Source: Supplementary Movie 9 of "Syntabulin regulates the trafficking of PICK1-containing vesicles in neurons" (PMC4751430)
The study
The authors work on PICK1, a peripheral membrane protein that binds membrane receptors and lipids, and syntabulin, a protein already known to bind kinesin. They express tagged forms of both in COS7 cells and in cultured rat hippocampal neurons, and use live imaging to examine PICK1-containing vesicles.

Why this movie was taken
It is one of a set of axon recordings comparing GFP-PICK1 expressed alone with GFP-PICK1 co-expressed with syntabulin constructs. Here, dissociated neurons were transfected on day in vitro 5 with GFP-PICK1 and myc-tagged full-length syntabulin, and axons were imaged live on day 10. The single greyscale panel is taken to be the GFP-PICK1 signal; myc-syntabulin carries no fluorescent tag and is not seen. Wide-field imaging with a 60× objective, in saline containing TTX and picrotoxin; one frame every 3 s for 5 min (101 frames). No clock or scale bar is visible, and the direction of the cell body is not marked.

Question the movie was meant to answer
How is GFP-PICK1 distributed along the axon when full-length syntabulin is co-expressed, and do the PICK1-containing vesicles change position over 5 min; if so, which ones, how far and in which direction?

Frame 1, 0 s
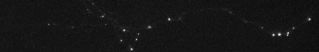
GFP-PICK1 in this axon is concentrated on discrete membrane carriers or clusters, with only a little spread along the shaft. Separate puncta of unequal brightness stand out against a faint axon outline, and several share one stretch while long intervals hold almost none. PICK1 works as a dimer: its BAR domain binds curved membrane and its PDZ domain binds the tails of receptors and other membrane proteins, so it can sit on vesicles with their cargo. Each punctum is diffraction-blurred, so it could be one vesicle, several together, or PICK1 gathered at a varicosity.

Axonal vesicles move on microtubules, which in axons point plus-end outward; kinesin-1 carries cargo away from the soma and dynein brings it back. Syntabulin is known from other work as an adaptor joining kinesin-1 to cargo. The experiment asks whether extra syntabulin, unseen here, changes how PICK1 vesicles are distributed and moved. TTX blocks action potentials, limiting activity-driven changes in traffic.

Thin processes meet or cross near the group of puncta in the branched region. A still frame cannot tell docked from moving vesicles, and without a marked soma, any travel cannot yet be called anterograde or retrograde.

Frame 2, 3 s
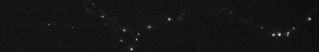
The PICK1 carriers stayed where they were over these 3 s: every bright GFP-PICK1 punctum, both in the branched region and in the tight group farther along the axon, keeps its position and its spacing from its neighbours. In other axons, cargo on an engaged kinesin-1 or dynein typically runs at about 0.5–1 µm/s. In 3 s that would carry a vesicle 1.5–3 µm, several times the width of a diffraction-blurred spot, so none of the bright puncta appears to have been in a sustained run.

They may be paused on microtubules, tethered at varicosities, or between runs, since axonal vesicles often alternate long pauses with short bursts of travel. One interval cannot separate these, and it does not show that syntabulin fails to recruit a motor. The fainter shaft signal varies only at the level of noise, so it gives no evidence of PICK1 leaving or joining membranes.

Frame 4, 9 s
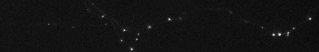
The PICK1 carriers remain essentially parked for a further 6 s. The GFP-PICK1 puncta around the branched region keep their spacing, and so do those in the tight group, where the closely paired spots still sit side by side without separating or clearly fusing. With the earlier interval, this makes pausing or anchoring the usual state of these carriers so far, although 9 s is still short compared with the long pauses known for axonal vesicles.

One possible exception is the bright punctum beyond the tight group, which edges slightly away from its neighbour, by less than its own width. A sustained kinesin or dynein run would carry it much farther in 6 s. It is more likely jiggling on a tether, making a brief motor step or riding on a flexing axon, and later frames must show whether the shift continues. Carrier arrest does not tell us whether syntabulin or a motor is bound.

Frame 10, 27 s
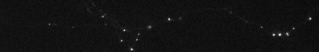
The PICK1 carriers are still nearly all anchored, but one pair in the tight group now rearranges locally. Its two GFP-PICK1 puncta, the brighter above the dimmer, stay lined up across the axon until about 21 s, draw closer by 24 s, and by 27 s have tilted, the brighter member shifting toward the two bright neighbours. The displacement is about a spot's width, while those neighbours hold still, so the whole axon has not simply flexed.

These are probably two vesicles loosely held in one varicosity, or a single elongated carrier pivoting on a tether. Brief motor tugging or confined diffusion could each do this. The two parts remain distinguishable at 27 s, so the closeness at 24 s is not evidence of fusion.

The bright punctum beyond the group has not continued its earlier slight shift, which favours jitter over a motor run. Over 27 s, none of the bright carriers has made a sustained run.

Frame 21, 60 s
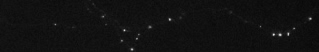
One PICK1 carrier has now made a short directed move while the rest stay parked. The outlying GFP-PICK1 punctum on the thin process beside the branched region travels along that process toward the branches. It covers most of its path of roughly two spot widths by 33 s, creeps on until about 48 s, then stops. This run-then-arrest fits brief motor engagement followed by recapture. It halts about where a faint GFP-PICK1 signal already lay, perhaps a varicosity or another vesicle, but fusion cannot be resolved. Without a marked soma, either kinesin or dynein could have driven it.

The restless pair in the tight group swings back across the axon by 39–48 s and stays there as one elongated spot. That reversal favours pivoting or confined motion on a tether over departure. The small punctum leading into the group slips slightly away from it after 48 s, still too little to call a run. Most carriers thus stay put although syntabulin was co-transfected; both its presence in this axon and any motor binding remain unseen.

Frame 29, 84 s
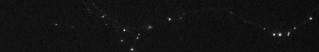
One small PICK1 carrier now makes a short directed move while its brighter neighbours stay parked. The punctum leading into the tight group had slipped slightly away before 60 s; it reverses, creeping toward the group until 72 s and advancing about a spot width by 75 s. It then stops, still well short of the two bright puncta, which hold their positions, so axon flexing is unlikely.

This is probably a brief motor pull or release from a tether, followed by recapture. The reversal could reflect opposing motors or a loose tether; it does not identify kinesin or syntabulin as the driver.

In the branched region, the lower of two close small puncta shifts toward its partner between 63 and 69 s, by about a spot width at most, then drifts slightly back, more like confined motion than transport. The restless pair tilts again but stays in place. So far the clearest moves are short hops by dimmer carriers; the brightest, perhaps larger clusters or anchored groups, remain put.

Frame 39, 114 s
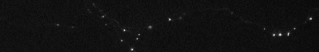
The PICK1 carriers return to a nearly stationary state for these 30 s, with no sustained run. The small punctum leading into the tight group stays where its 75 s hop left it, and the two bright puncta beside it keep their spacing. That carrier was therefore recaptured, giving a pattern of brief hops followed by long holds.

The restless pair still appears as one tilted, elongated GFP-PICK1 spot. It shortens gradually until about 105 s, then lengthens slightly by 114 s without leaving its site. This supports confined motion of one or two tethered carriers, while a tilt in depth could also shorten the spot; it is not evidence of fusion. On the process beside the branched region, the outlying punctum edges toward the branches by 90 s, slips back slightly, then edges forward again, always within about a spot width.

Anchoring thus still outweighs motor-driven travel, despite the co-expressed syntabulin.

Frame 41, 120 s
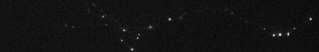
One PICK1 carrier has started the clearest directed run so far, while the rest stay anchored. The brighter GFP-PICK1 punctum on the thin process beside the branched region leaves its site and heads toward the branches in two successive same-direction steps, the second slightly longer. It covers about three spot widths in 6 s, closing more than half the gap to the dimmer punctum ahead. That neighbour holds still, so the process has not simply slid or flexed.

Steady progress along the process fits release from a tether and pulling by a microtubule motor better than confined diffusion. This is probably the carrier that hopped and stalled before, now moving in the same direction, so its arrest was reversible. By 120 s it looks dimmer and smeared, which motion or a focus change could cause, so it does not show PICK1 leaving the membrane. Kinesin or dynein remains undecided, since the soma is unmarked.

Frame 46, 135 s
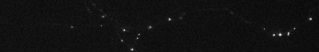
The running PICK1 carrier now catches its dimmer neighbour and stops there. It keeps its pace through 126 s, when the two GFP-PICK1 puncta touch as one elongated signal, advances only slightly to 132 s, and then holds as a single compact spot. The neighbour stayed put during the approach, so this site probably captures cargo, perhaps at a varicosity or on a microtubule obstacle. Overlap of two vesicles would give the same compact spot, so fusion is not shown.

A second, dimmer carrier nearer the branches moves the opposite way, toward this pair. It covers about two spot widths in two steps by 126 s, then also stops. A faint line suggests that both lie on the same process. If it is a single axon with uniform microtubule polarity, the opposing runs imply plus-end and minus-end motors, probably kinesin and dynein, though which run is anterograde is unknown. The bright carriers elsewhere remain anchored, with only the restless pair tilting in place.

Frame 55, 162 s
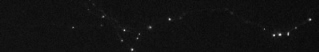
The PICK1 carriers stay mostly anchored, and the opposing runs seen up to 135 s are not followed by another long one. The clearest change comes late: the small GFP-PICK1 punctum just beyond the restless pair holds its place until 153 s, then moves along the axon toward the bright outlying punctum in two small steps. It covers slightly less than a spot width by 159 s and has stopped there by 162 s. It dims as it goes, perhaps from a focus change. That bright punctum edges only slightly the other way, so the axon has not simply slid. A brief motor pull or slack in a tether could explain so small a shift.

On the thin process, the carrier at the capture site is smeared along the process from 138 s, then appears as a compact spot slightly closer to the branches by 162 s. It is probably two overlapping vesicles rearranging or one shifting on its anchor; fusion remains unresolved. Everywhere else, PICK1 carriers only jitter, so capture still dominates in this axon.

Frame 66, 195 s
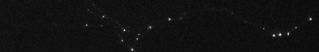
One PICK1 carrier now breaks free of the capture site and makes the longest run so far, while the others stay anchored. The compact GFP-PICK1 spot on the thin process holds until about 180 s, creeps toward the branches by 183 s and has moved about a spot width by 189 s. It then covers some four more by 195 s, nearly all of that in the last 3 s. If these spots are near the diffraction limit, that burst is probably at least 0.4 µm/s, compatible with motor transport. It closes nearly half the gap to the faint, stationary punctum ahead, which is the carrier that had run the opposite way and stopped at 126 s. This slow start and acceleration fit a tether yielding before a motor pulls freely, and capture was again reversible.

The run continues in the same direction as its earlier ones, so one motor type probably dominates on this carrier, though kinesin and dynein remain indistinguishable. GFP-PICK1 at the old site falls to background, and the departing carrier is about as bright as runner and neighbour were separately, added together. The two that met here therefore most probably travel together, joined or fused.

Beyond the restless pair, the small punctum stays where it stopped. The carrier leading into the tight group slips slightly away, within its usual jitter.

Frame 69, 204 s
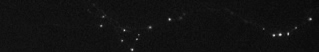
The running PICK1 carrier keeps going and reaches the faint, stationary GFP-PICK1 punctum ahead, completing the longest journey in the movie so far. That punctum is the carrier that ran the opposite way until 126 s and has waited there since, so two carriers that moved in opposite directions on one process now meet. The runner slows to about one spot width between 195 and 198 s, then covers about two by 201 s and three by 204 s, always toward the branches. Its target barely moves during the approach, so the carrier is travelling along the process rather than riding on a sliding one. This slow-then-fast pace probably reflects changing drag or motor number, although neither is visible.

At 204 s the two signals form one compact spot about one and a half times as bright as the runner alone, close to the sum of the two, as expected if they overlap. Docking, fusion and simply passing through would look alike here, and one frame cannot show whether the carrier has stopped. The consistent direction again favours one dominant motor type, still unidentified. Elsewhere PICK1 carriers stay anchored, so mobility along this axon is very uneven.

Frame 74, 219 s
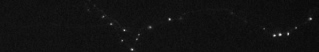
The running PICK1 carrier paused at the faint punctum for about 9 s, then left and continued toward the branches, so this site too held it only briefly. The combined GFP-PICK1 spot shifts by about half a spot width by 207 s and stays put until 213 s. It then covers somewhat over two widths by 216 s and one to one and a half more by 219 s, while the neighbouring puncta stay still.

GFP-PICK1 at the old site drops to background, and the departing carrier stays brighter than the runner was before the meeting. The faint carrier has therefore most probably joined the moving one, as at the earlier capture site, though co-transport cannot be told from fusion. That faint carrier had run the opposite way until 126 s; if it is now aboard, its direction has been reversed, as expected if the runner's motors dominate the pair.

Every long run of this carrier has had the same direction, which strengthens the case for one dominant motor, still unidentified. The tight group and other carriers only jitter, so movement has not become general in this axon.

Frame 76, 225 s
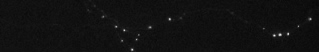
The running PICK1 carrier keeps going toward the branches but slows, and a second carrier beyond the tight group begins to move. The first GFP-PICK1 spot advances about one and a half spot widths by 222 s and slightly less than one by 225 s, with no reversal. The bright punctum near its path holds still, so the carrier itself is moving. It is now close to where faint processes appear to meet or cross. Slowing here could reflect crowding, a change of microtubule track or fewer engaged motors; none is visible, and it is unclear which process the carrier will follow.

The small punctum beyond the restless pair holds until 222 s, then hops about a spot width by 225 s toward the outlying bright punctum, the same direction as its earlier creep. Its neighbours barely shift, so this is probably brief release and motor pulling rather than axon flexing. The brightest carriers remain anchored.

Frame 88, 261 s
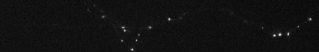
The running PICK1 carrier stalls for about 30 s where the processes seem to meet, then breaks free again toward the branches. Its GFP-PICK1 spot advances just under a spot width by 231 s, slips back about half a width by 243 s, and creeps forward to 255 s. It then covers nearly two widths by 261 s, with no net reversal. Hesitation at this point fits a microtubule junction or crowding, with the motor pulling against a tether or an opposing motor; the backslip alone cannot distinguish these.

The carrier now lies beside the bright stationary punctum, but the two remain separate spots. Its last step carries it alongside that punctum rather than straight into it, so it is probably on a neighbouring track or process, and there is no sign of fusion.

The small punctum leading into the tight group jumps almost a spot width away from it between 255 and 261 s, while the one beyond the restless pair does not extend its 225 s hop. The brightest carriers stay anchored.

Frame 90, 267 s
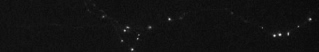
The running PICK1 carrier passes its bright stationary neighbour without joining it, then slows again. Its GFP-PICK1 spot covers nearly one and a half spot widths by 264 s, swapping sides relative to that neighbour, which hardly moves. It advances only about a quarter of a width more by 267 s. The two stay separate throughout, which supports the earlier reading that they occupy different tracks or processes and argues against capture or fusion here. The carrier has probably entered the faint process leading toward the rest of the axon, still without net reversal. Its spot is slightly elongated at 267 s, perhaps from movement or two vesicles travelling together.

Nearby, the lower of the two small puncta shifts toward its partner by somewhat less than a spot width, mostly by 264 s, while the partner holds still. This repeats its 63–69 s excursion, so a loose tether or a brief motor pull is likely. The tight group stays parked, and the small punctum leading into it holds its new site.

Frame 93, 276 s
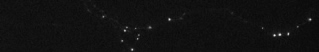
The running PICK1 carrier splits here: one part leaves along the process toward the rest of the axon while the other stays behind. The GFP-PICK1 spot is more stretched at 270 s, with a dimmer leading end, and by 273 s it has become two puncta more than two spot widths apart. The dimmer one advances just over another width by 276 s, along a faint process that leads to the next stationary punctum. The brighter remainder slips back about half a width, beside its unmoving neighbour.

Two vesicles that had travelled together could have come apart, which would favour joining over complete fusion at the earlier meetings. Fission of one carrier, with a motor pulling out its leading end against a tether, would look the same. PICK1's BAR domain binds curved membrane, but nothing here shows that it drives the split. The departing part keeps the original direction, so the same motor type probably still dominates on it. Elsewhere the carriers stay anchored.

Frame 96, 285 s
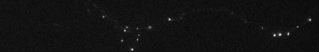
The PICK1 carrier that split off pauses for about 3 s, then resumes toward the next stationary punctum, far more slowly than in the burst that separated it. Its GFP-PICK1 spot holds its place from 276 to 279 s, then advances slightly less than half a spot width in each of the next two frames, with no backslip. It has closed only a small part of the remaining gap. The remainder left behind and its neighbour do not move, so the two parts are now independent, and the creep is not the process sliding. Fewer engaged motors, drag or a residual tether could each slow it; losing the remainder has evidently not freed it to run fast.

The lower of the two small puncta nearby slips back from its partner by about a third of a width by 282 s and stays there, partly undoing its earlier excursion, as expected for a loosely tethered carrier. The tight group and the other carriers remain parked, so any effect of extra syntabulin still coexists with widespread anchoring.

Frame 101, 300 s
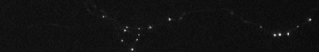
The PICK1 carriers end the recording as they spent most of it, parked, with two dim ones making short moves. The split-off GFP-PICK1 carrier advances most of a spot width by 288 s, faster than its preceding creep, then only jitters to 300 s, still well short of the next stationary punctum. Its remainder holds still, so this is another brief pull followed by arrest, in the same direction as before.

The small punctum leading into the tight group stays put until about 294 s, then slips away from it, covering roughly half a spot width between 297 and 300 s. This repeats the direction of its 255–261 s jump while the bright pair holds, but the movie ends before showing whether a run has begun.

Over 5 min, one carrier thus travelled far in repeated, mostly one-way bursts. It began dim but had grown about as bright as its anchored neighbour by the junction and still moved on, so brightness alone does not decide which carriers stay. The brightest of all remained anchored. With syntabulin unseen and the soma unmarked, this axon alone cannot assign the motor, or syntabulin's contribution.

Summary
PICK1 can sit on curved vesicle membranes and bind cargo tails. Such vesicles normally move by microtubule motors and stop at tethers or varicosities. In this axon, GFP-PICK1 stays in discrete puncta throughout, and anchoring dominates: the brightest carriers, including the two in the tight group, shift by less than half a spot width in 5 min. Dimmer ones wobble or hop by up to about a spot width (72–75, 153–159, 225, 258–261 s), and a restless pair tilts in place.

One carrier on the thin process beside the branches is the exception. It hops and stalls by 48 s, runs at 114–126 s to a neighbour, and waits until about 180 s. It then runs to a second carrier by 204 s; that one had itself run the opposite way at 120–126 s. After a pause the runner moves on without leaving a punctum behind and reaches the apparent process junction by 225 s. It hesitates for about 30 s, passes a stationary neighbour by 264 s and splits by 273 s. The leading part continues the same way and stops by about 288 s. This is probably motor transport broken by reversible capture.

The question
The movie answers this partly. With full-length syntabulin co-expressed, GFP-PICK1 lies in unevenly spaced puncta on a faint axon, and most keep their places (0, 84, 162, 261 and 300 s). One carrier travels about thirty spot widths, over a quarter of the imaged length, from the thin process into the branched region, almost always in one direction (24–48, 117–126, 183–225, 255–288 s). Another moves about two widths the opposite way by 126 s, and a few others shift about one.

Without a scale bar, only a rough floor is possible: if the spots are near the diffraction limit, the runner covers at least about 10 µm. Anterograde cannot be told from retrograde without the soma. In the companion axon with GFP-PICK1 alone, the signal fills the shaft and no punctum is seen travelling; with syntabulin-Nt, puncta are also present and several travel. One axon per condition, perhaps at different expression and display settings, cannot show syntabulin's effect.

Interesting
First, the runner probably gathers other carriers. After its stops near 135 and 204 s the sites fell to background, and each time the runner's brightness became about the sum of the two. At 273 s it split into parts that together kept most of its brightness. The second carrier had been moving the other way, so joining may have reversed it. I am fairly sure of the pick-up and the split; whether vesicles join or fuse is open. Two-colour photoconverted PICK1 with super-resolution imaging would test it.

Second, the brightest puncta stay fixed, perhaps as clusters or anchored pools at presynaptic sites. Brightness alone is not the reason: the runner, grown as bright as its anchored neighbour, still moved. Presynaptic markers, photobleaching and actin or microtubule disruption would test anchoring.

Third, the runner stops where PICK1 already sits and hesitates at the apparent junction. In other axons, synaptic-vesicle and active-zone carriers share pause sites and pause more when they meet each other (PMC3103415), and microtubule ends also hold cargo (PMC7873188). The pauses here are clear; their cause is a guess. Imaging PICK1 with microtubule-end and varicosity markers, and following repeated runs over the same sites, would show whether pauses recur there.

